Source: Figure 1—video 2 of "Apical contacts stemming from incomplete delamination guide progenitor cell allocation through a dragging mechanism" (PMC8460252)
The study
The authors use live imaging and mechanical perturbation in zebrafish embryos to study dorsal forerunner cells (DFCs), the small group of progenitors of the laterality organ (Kupffer's vesicle), and their relation to neighbouring extra-embryonic tissues. Earlier work had traced DFCs to the dorsal part of the enveloping layer (EVL), the superficial epithelium of the embryo.

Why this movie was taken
It is part of the basic description of DFC formation in an unperturbed embryo injected with zo1-GFP (tight-junction protein, apical cell junctions, green) and gap43-RFP (plasma membranes, white). Dorsal view, animal pole to the top; confocal z-stack maximum projections. Left: zo1-GFP at the EVL surface. Middle: gap43-RFP, below the apical face of the EVL. Right: merge. Dots at time 0: orange, cells fated to become DFCs; blue, other EVL cells. Undotted cells in the middle panel are deep cells of the blastoderm margin. A bracket marks the DFC group. Starts at 50% epiboly (5.3 hpf); one image every 1.7 min, clock 0.0 to 176.8 min. Scale bar 20 µm.

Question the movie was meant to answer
How do the surface outlines, shapes and positions of the orange-dotted and blue-dotted cells change over time, at the surface and below it?

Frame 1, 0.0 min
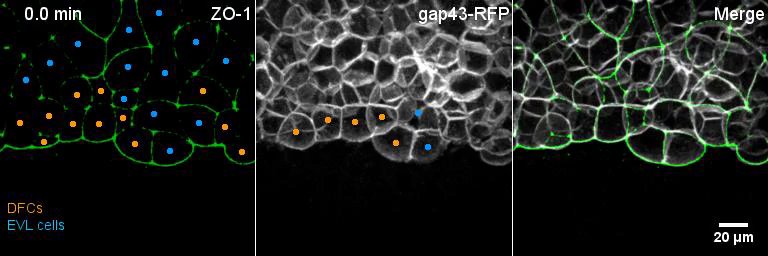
Three layers meet at the dorsal blastoderm margin at the onset of gastrulation. The EVL is a thin epithelial sheet sealed by tight junctions. Beneath it lie the looser deep cells, and vegetally the yolk cell, whose superficial syncytial layer (YSL) is known from other work to be bound to the marginal EVL by tight junctions and to transmit its pull through them during epiboly (PMC13139408). ZO-1 reports each EVL cell's apical outline, while gap43-RFP shows the cell bodies below, so the movie can test whether DFC progenitors lose apical surface, move inward, or do both, and whether they keep any surface attachment.

The future DFCs are still epithelial, in the first few rows at the margin, and most have open apical faces. Those faces are already smaller on the whole (roughly 100–650 µm², against 500 µm² or more in most blue-dotted cells), with overlap at the margin itself. One is extreme: a slit-like apex along the yolk border, beneath which gap43-RFP shows a rounded body about 25 µm across, so constriction has probably begun there. ZO-1 is strong and continuous along the vegetal border, but more punctate between many EVL cells. No separate internal DFC cluster exists yet. One orange and one blue cell bulge together toward the yolk, perhaps recent sisters, so marginal position alone does not predict fate.

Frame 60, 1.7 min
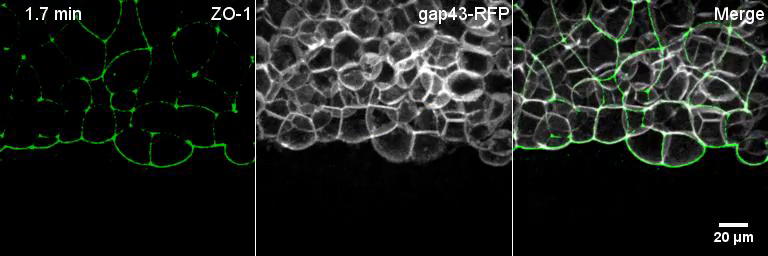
The marginal epithelium is essentially unchanged over these 1.7 minutes. The future DFCs keep their apical faces at the surface, their ZO-1 vertices stay where they were, and the cell bodies below hold the same arrangement, with no cell detaching or moving inward. The vegetal border has not measurably advanced over the yolk, and the two bulging marginal cells keep their shape.

No apex is collapsing abruptly here, not even the slit-like one at the yolk border. That would suit slow constriction, with actomyosin gradually shortening junctions while the cells stay sealed to their neighbours, but a single sampling interval cannot exclude faster steps. The small differences in the beaded ZO-1 between cells are within frame-to-frame flicker and do not show junctions being dismantled. The fate dots mark only time 0, so from here cell identity has to be followed from neighbour to neighbour.

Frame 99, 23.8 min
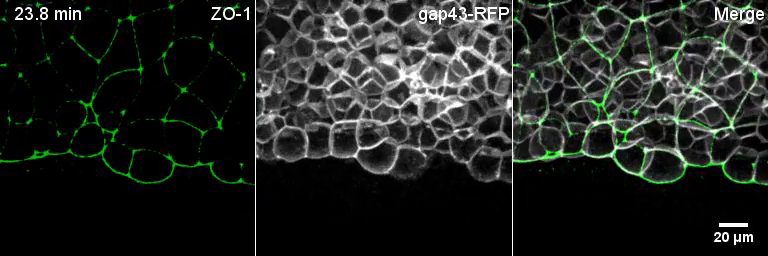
The marginal epithelium remodels unevenly while its junctions stay sealed, and several future DFCs lose apical surface at once. The slit-like apex on the yolk border narrows to a lens outlined by dense ZO-1. One row further animal, a cell's face is squeezed from about 13 to 6 µm wide. The small outline beside the bulging pair roughly halves in area, and the orange-dotted member of the pair narrows somewhat while its blue-dotted partner keeps its width. Neighbours under similar pull thus behave differently, which favours cell-specific junction shortening, probably by actomyosin, over uniform stretching by epiboly.

The yolk border advances about 10–13 µm in 22 minutes, and vertices further animal move at least as far (about 12–15 µm). The sheet is therefore not being stretched here, although embryo drift may contribute to the shift.

Below the surface, gap43-RFP shows marginal bodies remaining broad and rounded under these outlines, so apices shrink before any cell leaves the margin. Deep cells have rearranged and look more tightly packed, but no separate DFC cluster exists yet. ZO-1 remains continuous along the yolk border, and the first scattered ZO-1 puncta lie just vegetal to it, probably in the YSL.

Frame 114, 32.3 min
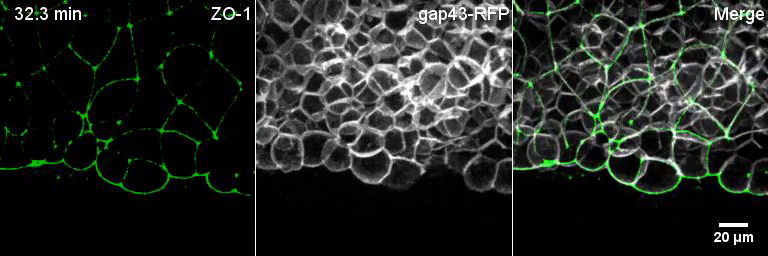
The marginal EVL keeps moving vegetally as one sealed sheet, while constriction stays local. Over 8.5 minutes its yolk border shifts about 7 µm, but the vertices further animal move nearly as far, so this is mostly translation (epiboly, perhaps plus embryo drift) with little stretching. The lens-shaped apex on the yolk border closes into a solid ZO-1 bar. Near the bulging pair, two more future-DFC apices stay in the network as tiny closed outlines, one slit-like and one triangular. A much broader rounded membrane profile stands out just beneath the triangular one. If both belong to one cell, it is flask-shaped, with a constricted apex, as expected if actomyosin shortens its junctions.

The broad marginal cell between these apices changes faster: its body becomes irregular at about 30.6 minutes, then a small rounded profile lies at its animal end, under the slit-like apex. It could be the body belonging to that apex, a daughter from a division, or a deep cell sliding underneath. The bulging pair hardly changes in apical width, so its earlier narrowing has not continued steadily. No separate DFC group is visible.

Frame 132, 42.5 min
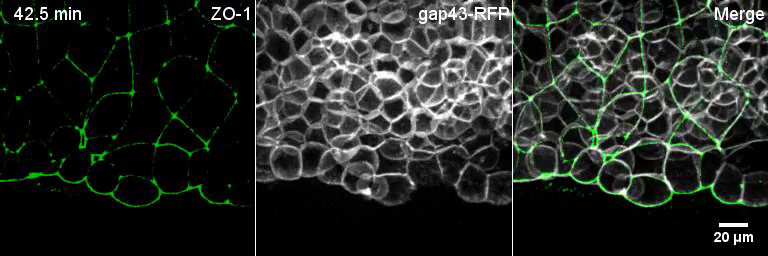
The EVL keeps its junctions sealed while individual marginal cells change shape. The yolk border and the more animal vertices both shift vegetally by about 8–10 µm, so the sheet is again mostly translating, with little stretching. Beside the bulging pair, the slit-like and the triangular apex both persist as tiny closed ZO-1 outlines, the slit narrower than before, so these cells probably keep small apical faces rather than having left the surface.

In the bulging pair, the member next to these outlines rounds up, its animal edge becoming convex, while its partner stays broad. From about 39 min, a rounded membrane profile roughly 18 µm across appears beneath their shared junction, and gap43-RFP then brightens where that junction meets the yolk border. This is faster than the apical change. One cell's body may be bulging under its neighbour, though a deep cell sliding beneath could look the same. ZO-1 remains continuous above it, so neither cell has visibly delaminated.

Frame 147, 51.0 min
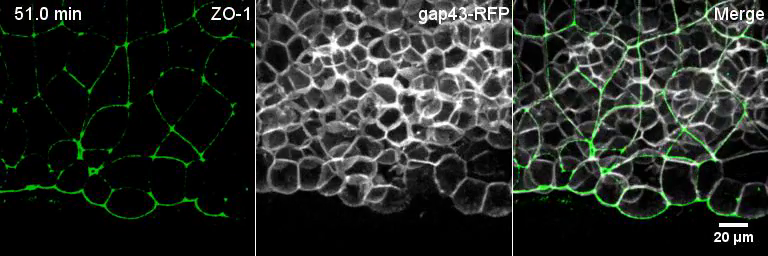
The marginal EVL keeps advancing without breaking its seal, and apical constriction deepens next to the bulging pair. The central yolk border moves about 8–9 µm vegetally, while vertices far animal move about 7 µm, so any stretching is slight. The slit-like apex closes into a solid ZO-1 bar, whereas the triangular outline beside it shrinks but still encloses a tiny open face at 51.0 min. The adjacent member of the pair also loses apical area modestly, while its partner keeps a broad face. This again fits local junction shortening, probably by actomyosin, within a sheet under shared pull.

Below these shrinking apices, gap43-RFP shows overlapping rounded profiles, one crossing the animal side of the narrowing member and another persisting under its partner. Cell bodies may be sliding beneath neighbours while their apices stay attached, but deep cells remain possible. The gap43-RFP brightening at the pair's junction faded within two minutes, so it was transient rather than a step toward delamination. No separate DFC cluster is visible.

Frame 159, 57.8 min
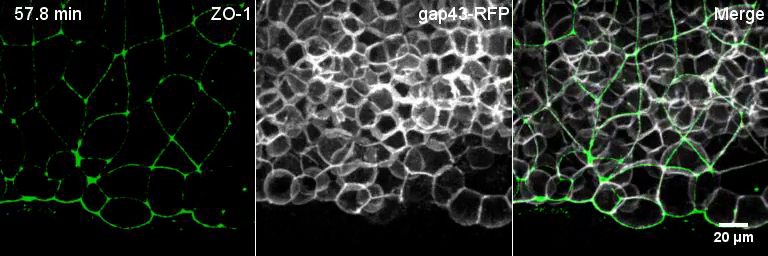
The shrinking marginal cells now separate apex from body more clearly, while the EVL stays sealed. In the narrowing member of the bulging pair, a beaded ZO-1 border lies inside the rounded gap43-RFP contour on the side facing its partner. Its body thus probably extends beneath the partner while its smaller apical face remains in the junctional network, a better case for bulging under than the ambiguous profiles seen earlier.

Next to it, the small triangular apex has closed into a dense ZO-1 focus, and the barred slit has shortened into a second compact one. Junctional material is being concentrated rather than lost, as expected if actomyosin constricts these apices. From about 56 min, a rounded body also spreads past a larger triangular apical outline one row animal to the margin. This outline can be followed back to an orange-dotted cell, and its face has slowly lost about 15–20% of its area since the start, so it is a later-constricting DFC progenitor, though a deep cell beneath it could look similar.

The yolk border and animal vertices both move vegetally by roughly 6–7 µm, so translation again dominates. No cell has visibly detached.

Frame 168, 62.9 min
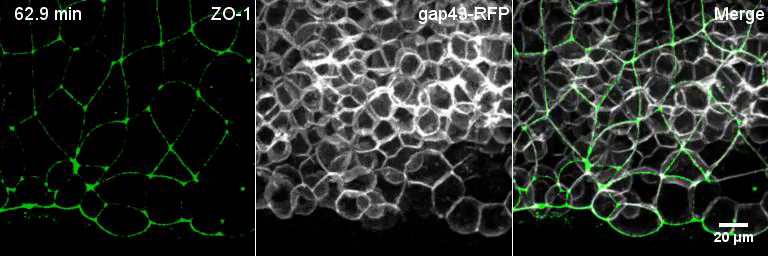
The marginal EVL keeps moving vegetally as a sealed sheet, and constriction spreads to another progenitor. The yolk border, most vertices and both compact ZO-1 foci shift about 5 µm together, so the junction between the foci keeps its length and the constricted apices travel with the network. Those foci hold rather than close further, and the narrowing member of the bulging pair keeps its small face. Nearer the solid bar on the yolk border, however, a neighbouring marginal face is drawn in toward the border, over a small rounded body, so the cells are constricting one after another.

Around the larger triangular outline one row animal to the margin, a rounded gap43-RFP contour still lies outside the ZO-1 border and moves with it. That persistence favours a cell body wider than its own apex over a deep cell passing beneath. The pair's yolk-side gap43-RFP brightens again at 59.5 min and fades by 61.2 min, so it is probably repeated membrane ruffling or folding.

Deep cells change faster: one rounds up within about two minutes, perhaps for mitosis or while squeezing between neighbours. No DFC cluster has separated.

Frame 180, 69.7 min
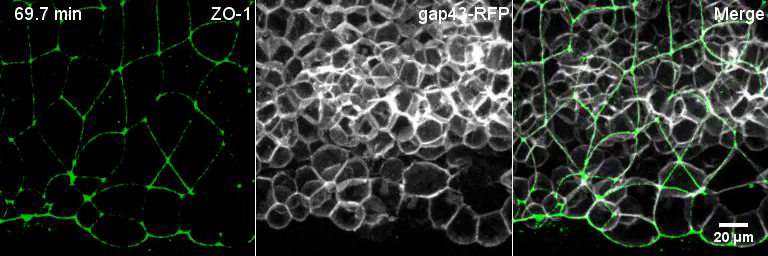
The triangular DFC progenitor one row animal to the margin now looks clearly wider below than at its apex. A single rounded gap43-RFP contour surrounds its ZO-1 triangle, bulging beyond both animal flanks, while the triangle's yolk-side edge shortens by about 3 µm. The contour has kept pace with the apex, so I read it as this cell's own body, displaced beneath its neighbours as the apex narrows, probably by actomyosin.

The yolk border, most marginal vertices and both compact ZO-1 foci advance about 8 µm together. Rounded bodies remain around these foci, and the narrowing member of the pair keeps its small apical face. Beside the bar on the yolk border, the marginal face that was being drawn in shrinks to a small, densely outlined shape over its rounded body.

The edge of the packed deep cells advances much less, widening the sparse zone beside the marginal bodies. Those bodies are thus travelling with their attached apices, not with the deep cells. None has visibly detached.

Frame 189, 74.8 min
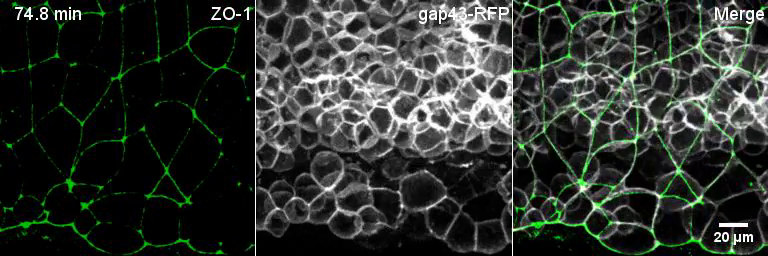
The DFC progenitors keep their shrunken apices while their bodies round up beneath the sheet. The triangular apex narrows only slightly over these 5 minutes, its yolk-side edge losing about 2 µm. Its body changes from an angular to a domed gap43-RFP contour, and the animal edge moves about 2 µm less than the apex, so the body extends further under its neighbours. A second rounded body, about 20 µm across, now stands out clearly just animal to the compact ZO-1 focus. Bright membranes from it and from the bodies around it converge on a single point at that focus, like the necks of flasks sharing one attachment, which suggests that several progenitors hang from the same small patch of surface.

The sheet advances roughly 4–7 µm, further on the triangle's side. Animal vertices show a similar gradient, suggesting slight rotation or drift rather than drag from the foci.

The deep-cell edge advances less again, so the marginal bodies now form a nearly continuous group across a clearer gap. This may be an early DFC cluster, but the ZO-1 network above remains sealed and no cell has visibly detached.

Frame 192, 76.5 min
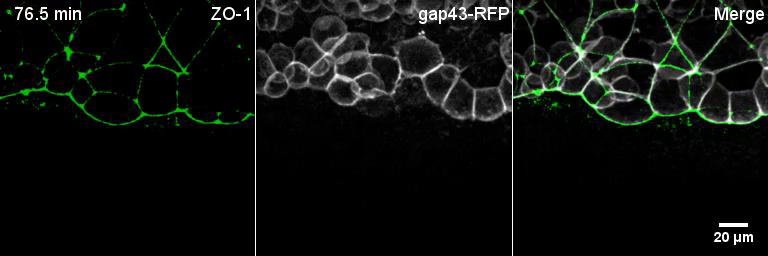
The EVL and its shrunken apices barely change over these 1.7 minutes. The whole scene jumps about 90 µm toward the animal pole because the field was re-centred on the margin, so epiboly did not reverse, and the deep cells left the view rather than the tissue. Relative to one another, the triangular apex, the two compact ZO-1 foci and the yolk border keep their spacing to within about 2 µm, so no further constriction or detachment is measurable. The domed body around the triangle looks somewhat more angular but remains wider than its apex, and the rounded bodies near the foci keep their places in the group.

The new view shows the yolk side of the margin in full. ZO-1 puncta, sparse there since about 24 min, now form a band just vegetal to the continuous border, densest beside the constricted border apices and probably in the YSL. In other work, YSL ZO-1 clusters are carried by actomyosin flow to this junction and reinforce it under tension; a single frame cannot show that flow here.

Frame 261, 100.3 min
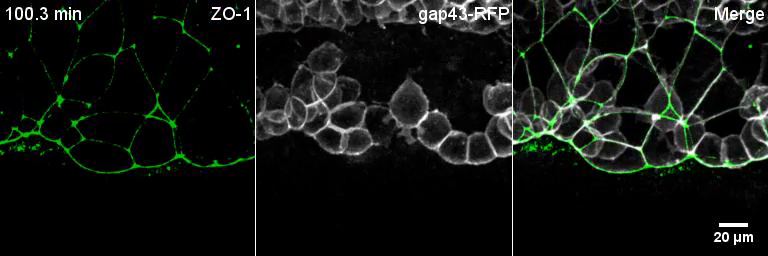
The triangular DFC progenitor becomes flask-like, and the group moves while still tied to the surface. Its apex keeps narrowing: its animal corner is drawn into a Y and its yolk-side edge shortens by about one-third (roughly 27 to 19 µm), probably by actomyosin shortening its junctions. The body below stays broad and becomes teardrop-shaped, extending a thin process animalward near 95 min, perhaps a protrusion or trailing membrane. Between this apex and the yolk border, two closely parallel ZO-1 lines run over a neighbouring round body, so a second progenitor probably keeps a slit-like face there. The EVL neighbour between the triangle and the ZO-1 foci widens, so the sheet stays covered as DFC faces shrink.

The yolk border advances about 33 µm at a steady pace, with shrunken apices and bodies keeping up, while the deep-cell edge falls behind. The bracket at 98.6 min confirms these bodies as DFCs. Apical attachment to a moving EVL explains this shared travel, though the bodies' own crawling is not excluded.

On the far side of the group more apices are pulled onto the yolk border, and ZO-1 puncta become clearly denser beside them, mostly by about 90 min, compatible with YSL flow.

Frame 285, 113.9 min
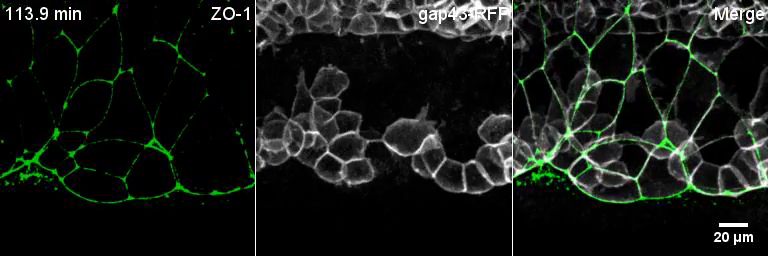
The DFC progenitors constrict their remaining apices further while one reaches across to a separate group. The triangular apex gradually closes into a narrow, dense ZO-1 wedge, still anchored in the network, consistent with continued actomyosin shortening. On the far side of the group, several tiny apical outlines also crowd into one bright ZO-1 patch at the yolk border.

Below, the teardrop DFC sends a broad, sheet-like extension across a gap of about 12 µm from about 102 min. It reaches the neighbouring cluster by 104–105 min and condenses by 107 min into a bright strand, which thins but still spans the gap at 113.9 min. Such a fast, directed sheet suggests an actin-driven protrusion making a first contact. On its other side this cell stays joined to its neighbour by a bright straight membrane border, and by 113.9 min it is oval and partly overlaps that neighbour. Thin animal-facing projections at 113.9 min may be protrusions or trailing membrane.

The border advances about 20 µm, the deep-cell edge less than half that, so attached DFCs still travel with the EVL. YSL ZO-1 puncta remain densest beside the crowded apices, as tension-dependent recruitment would predict. No detachment is visible.

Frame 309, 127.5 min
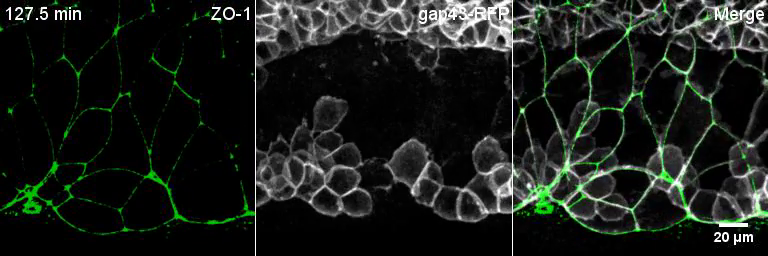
The DFC progenitors remain tied to the advancing EVL while their crowded apices tighten further at the yolk border. The former triangular apex collapses into a slender, dense ZO-1 link, continuous with the neighbouring slit-like apex that reaches the border. At the multicellular focus, elongated gap43-RFP bodies fan out from the small apices like petals, as expected if actomyosin constricts several neighbouring apices toward one shared point. The face of the bulging pair's narrowing member, next to this focus, shrinks as well.

Beside the focus, scattered YSL ZO-1 puncta progressively condense into a compact, partly ring-shaped patch, most clearly from about 120 min. That supports transport or tension-dependent recruitment toward the EVL–YSL junction, although local assembly could contribute.

The EVL border and most DFC bodies advance about 20–22 µm together; the deep-cell edge moves unevenly, mostly less. The membrane strand between the oval DFC and the cluster across the gap thins into fragments by 127.5 min, and the gap widens from about 12 to 18 µm. That contact therefore did not hold, whereas the cell's bright border with its other neighbour persists. No DFC has visibly detached from the surface.

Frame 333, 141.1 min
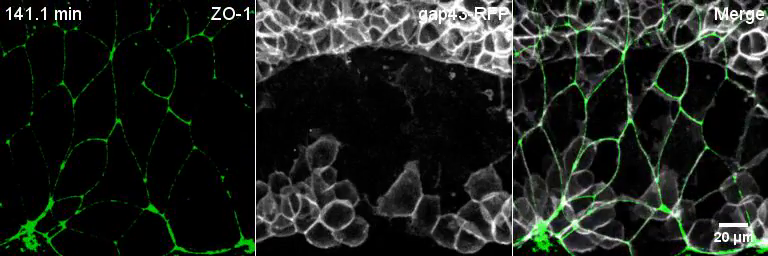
The DFC progenitors stay tethered to the moving EVL while one of them becomes strongly protrusive again. The oval DFC, which has lost its strand to the cluster across the gap but remains joined to its neighbour, starts a small lobe on that gap side near 134 min. By 136–138 min this lobe broadens into a sheet-like extension, at about 139 min its tip is thin and almost reaches the cluster, and by 141.1 min it has drawn back a little and the whole body is triangular. The gap between the bodies falls from about 20 to 12 µm. Such a broad extension, formed within minutes, suggests active, probably actin-driven spreading under the EVL, a second attempt at the contact that failed, though no stable contact is clear yet.

Above it, the collapsed apex remains a dense ZO-1 link, and the petal-like bodies still converge on the shared focus. Next to that focus, the narrowing member of the original pair closes to a slit between two parallel ZO-1 lines. The YSL ZO-1 ring compacts against the focus, consistent with recruitment to the EVL–YSL junction.

Marginal junctions advance about 22 µm, animal EVL vertices 14–18 µm and the deep-cell edge only 5–12 µm, so the DFCs still travel with the EVL, which stretches slightly.

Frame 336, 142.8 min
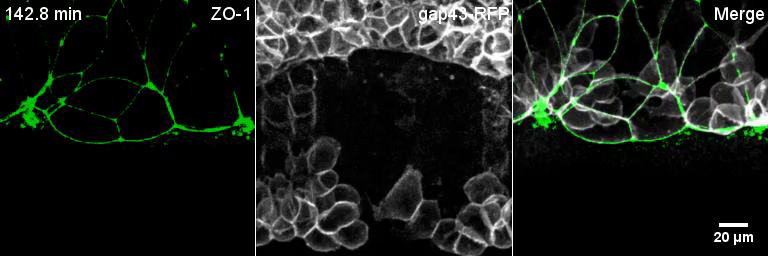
The DFC progenitors and the EVL above them barely change over these 1.7 minutes. The field was re-centred on the margin, so the sheet did not jump animalward, and the shared focus, the dense link from the former triangular apex and the neighbouring vertices keep their spacing to within about 2 µm. The triangular DFC body keeps its lobe facing the cluster, with a thin, ragged tip but still no clear contact. Faint cells newly visible at the sides of the gap43-RFP panel end at straight edges, so they reflect altered image masking, not migration.

The new view shows the whole border again. Between two dense ZO-1 foci, with DFC bodies gathered around each, broad EVL cells bow nearly 20 µm further over the yolk along a thin ZO-1 edge. This bow is about as deep as it was at 76.5 and 127.5 min, and it continues the bulge these marginal cells had at the start, so it need not result from the foci holding the border back. The two regions nevertheless differ: constricted apices and YSL ZO-1 clusters are concentrated at the foci, and the bowed EVL edge carries little of either, again fitting tension-dependent recruitment.

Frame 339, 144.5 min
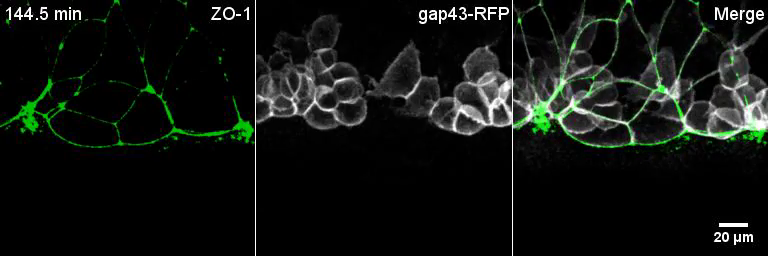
The DFC progenitors keep their arrangement over these 1.7 minutes. In the gap43-RFP panel the re-centring follows one frame after ZO-1, so the bodies did not jump animalward and the deep cells merely left the view. The faint side cells that appeared at 142.8 min are gone too, confirming that they came from masking. The EVL border and its vertices advance only about 2–3 µm together, and the constricted foci hold.

The steady view shows how the group is organised. The triangular DFC still shares its bright, straight membrane border with an angular neighbour, which adjoins the cluster beyond it. Only the gap on its other side remains, and its ragged lobe points into that gap without clear contact. The angular neighbour has a faint, irregular veil toward the yolk, probably a thin lamella. Protrusions plus stable cell–cell borders could knit DFCs together while their apices remain attached above, though a single interval cannot show adhesion strengthening.

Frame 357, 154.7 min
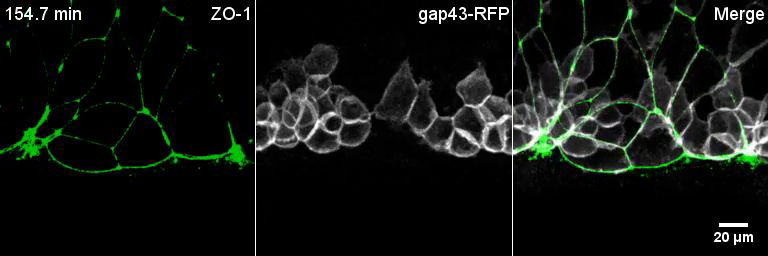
The DFC progenitors become a more continuous chain beneath the EVL, while most apices stay anchored in it. The triangular DFC's lobe reaches the neighbouring cluster through a thin, ragged bridge at about 148–150 min, then narrows to a fine strand that still spans the gap at 154.7 min. This renews the contact lost by 127 min, though it could again be a fragile tether rather than stable adhesion. Its angular neighbour loses its yolk-side veil, grows taller and pushes up an animal-facing projection, keeping the bright shared border.

In the cluster on that neighbour's far side, the most animal DFC forms a rounded side bulge by 151 min that enlarges at 153 and flattens into an angular corner by 154.7. Such speed suggests a bleb, whereas actin may build the sheet-like protrusions; both kinds are known in DFCs from other work (PMC4958335).

The border advances about 16–19 µm and animal EVL vertices mostly 11–17 µm, so the sheet stretches only modestly. The slit-like apex beside the shared focus fills in to a dense ZO-1 bar joined to it, so one more progenitor adds its apex there. The dense link under the former triangle, in contrast, starts to break up near the yolk border. YSL ZO-1 remains beside the foci; no complete detachment is visible.

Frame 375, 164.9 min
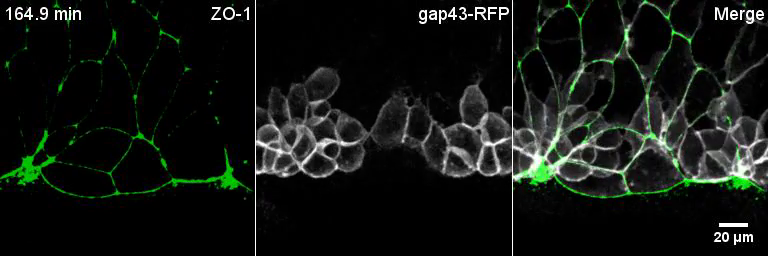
The DFC progenitors consolidate from scattered, protrusive cells into a compact epithelial-like chain. The triangular DFC and its angular neighbour round into smoother ovals while keeping their bright shared border. The fine strand to the neighbouring cluster persists and by 164.9 min looks more like a tapered corner of the cell body, which favours a lasting contact this time. The most animal DFC of the opposite cluster, angular at 154.7 min, draws into a cone by about 158 min and ends as an oval with a thin tip, so its protrusions are short-lived.

At the surface, the apices now behave in two ways. Beside the shared focus the last slit-like face is a solid ZO-1 bar drawn against it, and the petal-like bodies beneath lengthen animalward with less overlapping borders, as adhesion plus continued anchorage would predict. Above the two oval DFCs, the dense ZO-1 link loses about a quarter of its signal and breaks into separate spots, while the neighbouring border brightens. Their junctions are probably being dismantled, or stretched thin as EVL cells close over them, so these DFCs may be starting to release.

The yolk border and foci advance about 17–18 µm and animal vertices about 15 µm, so translation dominates over stretching. YSL ZO-1 persists beside the foci; no detachment is directly seen.

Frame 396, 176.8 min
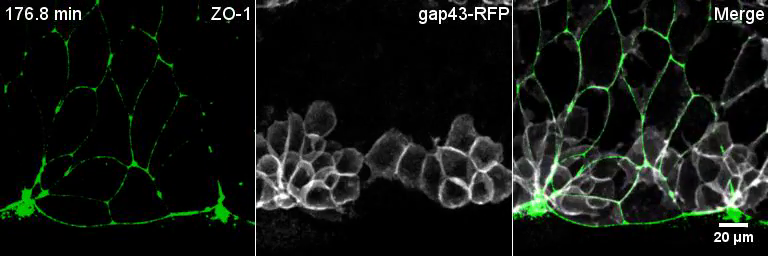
The DFC progenitors end the movie as a nearly continuous, more compact chain beneath the EVL, most of it still gathered under constricted apices at the yolk border. The two cells that bridged the gap become more angular and lean together, and the tapered corner now meets the neighbouring cluster closely, which further supports lasting contact. In the opposite cluster, the tall DFC keeps a thin animal-facing tip until about 168 min, turns ragged near 170–172, then settles into a broader polygon with straight borders against its neighbours. This fits adhesion winning over short-lived protrusion.

The ZO-1 link above the two bridging cells falls by another third and is reduced to isolated spots, no longer continuous with the yolk border, although the nearby border and foci stay bright. A general loss of focus or signal therefore does not explain it. These DFCs are probably losing their apical attachment, but their membrane necks cannot be followed.

The foci advance about 21–23 µm, the bowed border between them about 20 µm and animal vertices about 15–19 µm, so the constricted apices are not lagging, which weakens any idea that they simply hold the border back. Deep cells just re-enter the view at its animal edge, still tens of micrometres behind. YSL ZO-1 persists beside the foci, so constriction and inward displacement are clear, while complete detachment is not seen.

